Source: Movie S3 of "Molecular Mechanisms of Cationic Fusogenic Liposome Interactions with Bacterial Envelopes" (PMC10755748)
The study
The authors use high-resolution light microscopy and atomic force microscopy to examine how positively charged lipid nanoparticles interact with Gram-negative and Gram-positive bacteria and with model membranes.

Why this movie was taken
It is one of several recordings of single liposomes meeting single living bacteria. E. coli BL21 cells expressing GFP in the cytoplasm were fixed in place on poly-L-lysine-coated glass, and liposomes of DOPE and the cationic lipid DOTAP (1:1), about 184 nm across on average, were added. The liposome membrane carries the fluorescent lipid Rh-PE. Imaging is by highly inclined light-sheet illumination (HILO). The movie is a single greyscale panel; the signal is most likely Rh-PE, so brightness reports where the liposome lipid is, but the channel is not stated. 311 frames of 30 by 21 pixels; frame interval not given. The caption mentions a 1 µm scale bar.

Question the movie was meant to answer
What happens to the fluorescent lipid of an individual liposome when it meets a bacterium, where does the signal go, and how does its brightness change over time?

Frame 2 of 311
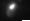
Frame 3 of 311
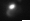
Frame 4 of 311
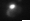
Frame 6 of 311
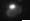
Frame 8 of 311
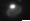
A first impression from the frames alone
Lipid label visibly travels around one bacterial envelope in successive frames. Seen: in frames 2-3 only one end of the cell carries an arc and the far end is almost empty. The far end becomes a faint band by frames 4-6, the gap opposite the contact fills by about frame 8, and the outline is nearly even by frames 9-12. The old arc loses its local peak as the rest gains. Inference: presumed Rh-PE is spreading laterally in a continuous membrane, slowly enough to be followed. Steady GFP bleed-through would not be directional. With the frame interval, this could become a single-cell measurement of foreign-lipid mobility in a living envelope, and could suggest which membrane or leaflet carries it. A focus change or later arrival of separate label is not excluded.

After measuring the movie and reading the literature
Liposome dye appears to spread around one bacterium
In one bacterium, dye from an artificial lipid particle lights up the near end first and evens out around the rest within about ten movie frames, which fits dyed lipid sliding along the cell's envelope, but a small tilt of the cell fits about as well and has not been excluded.

What cannot be decided comes first. The movie has no GFP channel, depth information or stated interval, so spreading of lipid and tilting of the cell cannot be separated by a direct test. The tests I could run do not exclude tilt.

What is seen, in 1 cell, is what the first reader described. A cationic liposome sits on the long side of an E. coli cell. On a capsule fitted to the plateau image (1.76 x 0.89 um), the left pole is fully labelled in frame 2 while the right and lower right are at 10-20% of their final level. The right pole passes half-plateau at frame 5 and the side opposite the contact at frames 6-7. The left pole falls by about 15% meanwhile. A static blob nearby is unchanged, and simple brightening of the final picture fails in early frames.

The likeliest cause, at 60%, is lipid mixing near the left end followed by lateral spread of Rh-PE. Dimming of the first pole, late filling opposite the contact, and a gradient that turns toward the liposome favour it. Diffusion on the capsule gives 6-8 square pixels per frame, about 0.08-0.11 um2.

Several results go against it. A tilt-like ramp fits better over the whole sequence (2.31 with a fixed near end, against 2.62 for diffusion with a free starting pattern), although the two are nearly equal in frames 3-5 and the ramp borrows the measured final image. Synthetic tilt yields an apparent diffusion coefficient too. The liposome moves 0.3 um as the far end appears, and the visible lipid gain exceeds the clipped liposome's loss. The only other fusion movie, S4, fills one way round over about 100 frames and leaves the sector beside the liposome until last, so it is no replicate. S2, attachment only, shows no cell label. In the paper's Figure 5d many cells keep low coverage, so nothing here can be extended to cells in general.

The paper already says Rh-PE diffuses into the membrane and shows one-sided then fuller label in Figure 6c, but plots only the attachment site. Contact-then-spread of outer-membrane material is known in Myxococcus, with a lipid dye at 8.1 um2/s; an E. coli plasma-membrane dye moves at 0.6-2.7 and LPS at about 0.02. What is left as new is a filling order and a per-frame rate from one cell. The suggested reading of membrane or leaflet is untested.

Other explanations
1) Cell tilt or settling bringing the far end into the illuminated layer: 30% as main cause; a partial contribution is likely. For: supplement calls the movies TIRF; the liposome moves as the far end appears; better overall fits; synthetic tilt mimics D; S4 looks like cell motion. Against: near pole dims by about 15%, which a fixed near end would not; far side fills last; gradient rotates.
2) Second liposome or label arriving from solution: 4%; no second bright spot on the cell was seen, not formally tested.
3) Focus or global brightness change: under 3%; static blob and failed separable model.
4) GFP bleed-through: under 2%; the supplement records addition with 561 nm and the change is directional.
5) Bleaching explains the left-pole fall: under 2%; that arc is flat from frame 9 to 20.

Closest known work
Nearest: PMC10755748 (source, opened): same event, described as Rh-PE diffusing into the membrane. Left as new: only the frame-by-frame filling order and a per-frame rate in 1 cell.
PMC3721248 (opened, passages): Myxococcus outer-membrane fusion; transferred OM sfGFP appears at the contact then spreads, shown by kymograph; DiO lipid dye 8.1 um2/s by FRAP. Same kind of contact-then-spread; differs in species, donor and minutes scale.
PMC4276291 (opened): BODIPY FL-C12 in E. coli plasma membrane, 0.6-2.7 um2/s; different probe and membrane.
PMC13043748 (opened): LPS in E. coli confined, about 0.02 um2/s.
PMC6776645 (opened): cubosomes fusing with flat bilayers, not cells.

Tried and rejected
Separable brightening. Source depth (bottom, middle, top: D still 6), dropping frame 2, dropping pre-movie delivery (D still 6). Excluding tilt by fit quality: failed, tilt fits better overall. S4 as a replicate: rejected; at frame 80 the 30-degree sector near the liposome is dimmest (35 v 79 at 300 degrees), filling runs 300, 330, 0, 30 degrees, and the liposome moves about 4 px. Frame interval from Figure 6c: not obtained; S3 layout unmatched, and for S4 one constant interval taken from the last stamp (10.38 s over 427 frames) did not look consistent with the 0.69 and 5 s panels by eye.

